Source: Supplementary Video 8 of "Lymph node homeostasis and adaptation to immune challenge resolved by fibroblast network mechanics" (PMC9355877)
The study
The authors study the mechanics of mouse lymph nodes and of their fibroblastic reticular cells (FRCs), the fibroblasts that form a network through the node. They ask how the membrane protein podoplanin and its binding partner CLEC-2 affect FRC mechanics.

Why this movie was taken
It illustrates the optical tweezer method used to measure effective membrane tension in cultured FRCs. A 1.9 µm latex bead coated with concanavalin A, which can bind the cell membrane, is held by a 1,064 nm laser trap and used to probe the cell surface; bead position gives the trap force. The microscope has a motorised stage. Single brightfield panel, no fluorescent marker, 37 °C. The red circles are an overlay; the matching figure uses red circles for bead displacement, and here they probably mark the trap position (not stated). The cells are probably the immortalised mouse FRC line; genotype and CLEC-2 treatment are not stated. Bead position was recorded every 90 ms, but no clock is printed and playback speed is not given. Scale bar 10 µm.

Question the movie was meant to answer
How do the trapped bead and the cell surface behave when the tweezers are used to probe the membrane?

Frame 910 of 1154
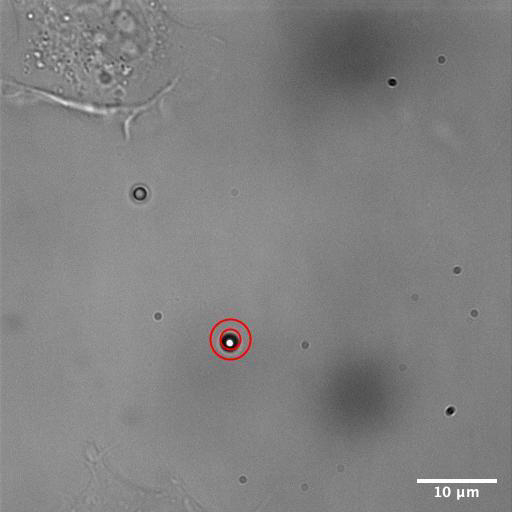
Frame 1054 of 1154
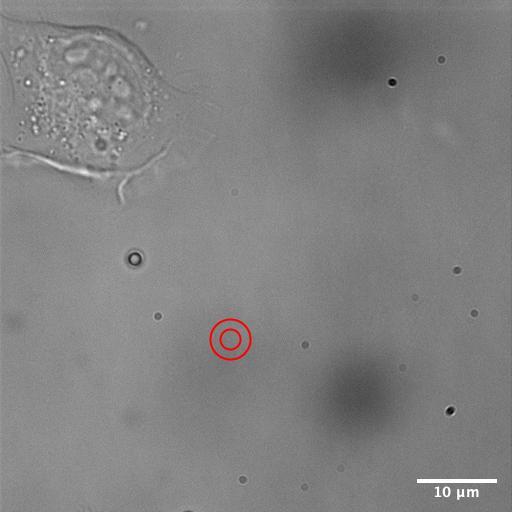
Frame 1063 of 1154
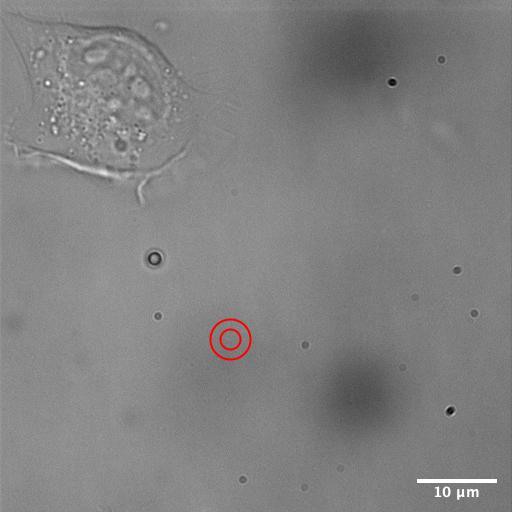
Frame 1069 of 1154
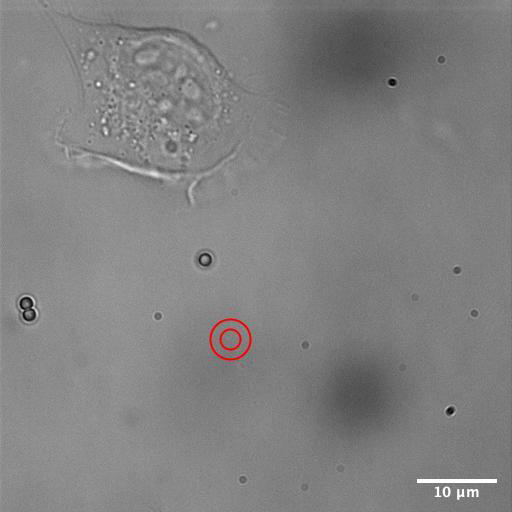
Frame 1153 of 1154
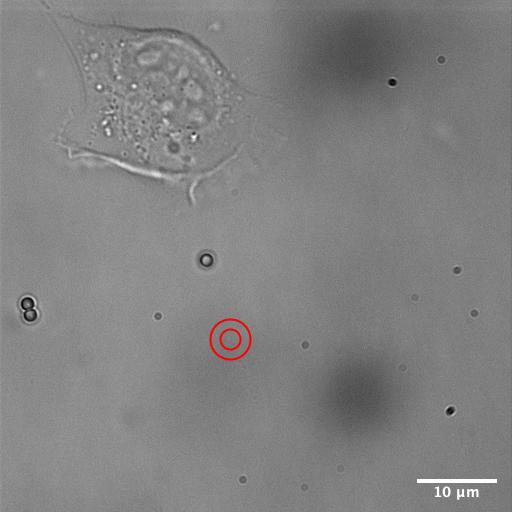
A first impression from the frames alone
The recoil looks far too slow for a typical tether force pulling against fluid drag alone. Seen: the bead leaves near frame 1012, is about 16 µm from the trap at frame 1021, and was noted about 22 µm away near frame 1054. That is roughly 1.7 µm per frame, then about 0.2 µm per frame, of which the stage supplies under 1 µm in the slow phase. Known: Stokes drag on a 1.9 µm bead in warm medium is about 12 pN per mm/s. If movie frames match the 90 ms recording, which is not stated, the fast phase needs only a few tenths of a pN and the slow phase about ten times less. Tether forces in other cells are usually several pN or more. Inference: retraction may be limited inside the system by lipid flowing back past cortex-anchored proteins, by a tether that went slack or gained cytoskeleton, or by drag near the cell. The recoil could then be a calibration-free readout of membrane flow resistance.

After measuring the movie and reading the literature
Released bead recoils too slowly for fluid drag
In the one recoil filmed, a bead that left its laser trap while pulling a thin membrane tube from a lymph-node fibroblast moved back much more slowly, and slowed down more, than it would if the tube kept its measured pull and only water resisted it.

What cannot be tested comes first. The movie holds one recoil (1 of 1 bead, 1 cell). No other movie of the paper shows tweezers, and there is no marker, drug or timed laser shut-off. Cause and mechanism are therefore untested.

A sticky bead draws the fibroblast's membrane into a thin tube. Near frame 1012 the bead leaves the trap and the tube pulls it home. With stage motion subtracted, speed on clean frames falls from 1.37 to 0.18 µm per frame over 20 frames, 7.7-fold. A faint first interval and an edge-cut last one extend this to about 25-fold. The observation stands.

Is this too slow for water drag? Three tests bear on it. First, shape. While the tether was held, bead displacement depended weakly on length; over the lengths crossed, force should change 1.13-fold. Drag against that force fits the track badly (rms 1.03 µm); an exponential fits well (0.064 µm). This needs no clock but assumes the held force persists during rapid shortening. Second, size of force. The paper's typical stiffness turns the displacement into about 40-57 pN held and about 70 pN before exit. At 15-60 ms per frame, drag accounts for only 0.6-2.5 pN early and about 0.1 pN or less late. Third, the clock itself: diffusion of one floating particle pools to 15-60 ms, but windows scatter from 2.6 to 134 ms. Sub-millisecond frames are excluded; a few milliseconds are not. In that corner, with wall drag, the first interval alone could approach the tether force; later ones could not.

The tether shows internal resistance: displacement rises with pull speed and relaxes over tens of frames. That friction predicts recoil near 0.75 µm per frame, inside the observed range. But a membrane friction law with the held force does not explain the slowing: the fit needs an exponent near 20, where a review gives about 4. A tether that loses tension as it shortens faster than lipid can drain, or a viscoelastic one, fits better. Actin in the tube and wall drag in the tail remain open.

The paper does not report or plot this. Tether resistance far above bead drag is known in neutrophils, and viscoelastic protrusions are known in HEK cells. What is left is one free-recoil curve in an FRC. The 'calibration-free readout' is overstated: a time constant is calibration-free, a resistance is not. Timed shut-offs at several lengths would decide.

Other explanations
Each for 1 recoil.
1. Drag alone with a fast clock (6%): against it, bad fit, 7.7-fold slowing and particle diffusion. For it, the clock scatter keeps the first interval uncertain.
2. Stage motion (under 1%): subtracted; the bead goes on slowing after the stage stops.
3. Trap still holding the bead (3%): forces act only within about a bead radius, but slowing continues over many µm. Laser state is not visible; displacement rose from 4.0 to 5.0 px in the last stage move, which favours forced exit but does not prove it.
4. Drag near coverslip or cell (7%): a few-fold at most unless nearly touching; bead height was not measured. May add to the slow tail.
5. Tether loses tension or goes slack as it shortens (40%, part of the main explanation): best fits the exponential stopping at about 18 µm, with the bead at the frame edge still about 8 µm from first contact (inference). Untested.
6. Actin in the tether, or attachment to an existing filopodium (20%): no marker; visual impression only.

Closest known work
Nearest opened: PMC8230032 (neutrophil tether review): force = threshold + 2.pi.eta_eff.v (45 pN; 1.8 pN.s/µm), shear thinning (force about v^0.25), viscoelastic relaxation, and long tethers retracting given time. Same: tether resistance far above bead drag. Left as new: one free-bead recoil curve from an FRC, slowing more than that shear thinning with the held force would give.
PMC3579816 (opened): HEK protrusions fit a standard linear solid with relaxation and hysteresis; bead moved under control.
PMC10511455 (opened): viscoelastic model of T-cell nanotube extrusion; no free recoil in passages read.
PMC9887938 (opened): fibroblast tethers; frequent tether loss, and cites no velocity effect on force in 3T3 at 0.07-1 µm/s, which does not match the velocity dependence seen here, though speeds differ.
PMC11580022 (opened): tension propagation speed depends on cell type.
PMC13578904 (opened): actin contraction in axonal nanotubes.
PMC3869752 (opened): fibroblast tethers; no match for recoil.
Classic tube-retraction papers are recalled only and were not found by search.

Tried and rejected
Went against the reading: clock windows disagree (2.6-134 ms) and particle diffusion is uneven between x and y (up to 3.6-fold in one window), so drift or uneven shape affects it; shear-thinning friction with the held force fails; the two-exponential fit ran to meaningless values; some relaxation fits are loose (39.8 +- 9.1; 22.5 +- 11.3 frames). My first version's 25-fold slowing used one faint and one edge-cut frame; the robust figure is 7.7-fold.
Rejected methods: dark-ring tracking inside the red overlay; reference bead before about frame 470. Full re-decoding was refused, so duplicated even frames are not excluded; they would change the clock equally for particle and bead. Ten searches of titles and abstracts found no direct free-recoil study.

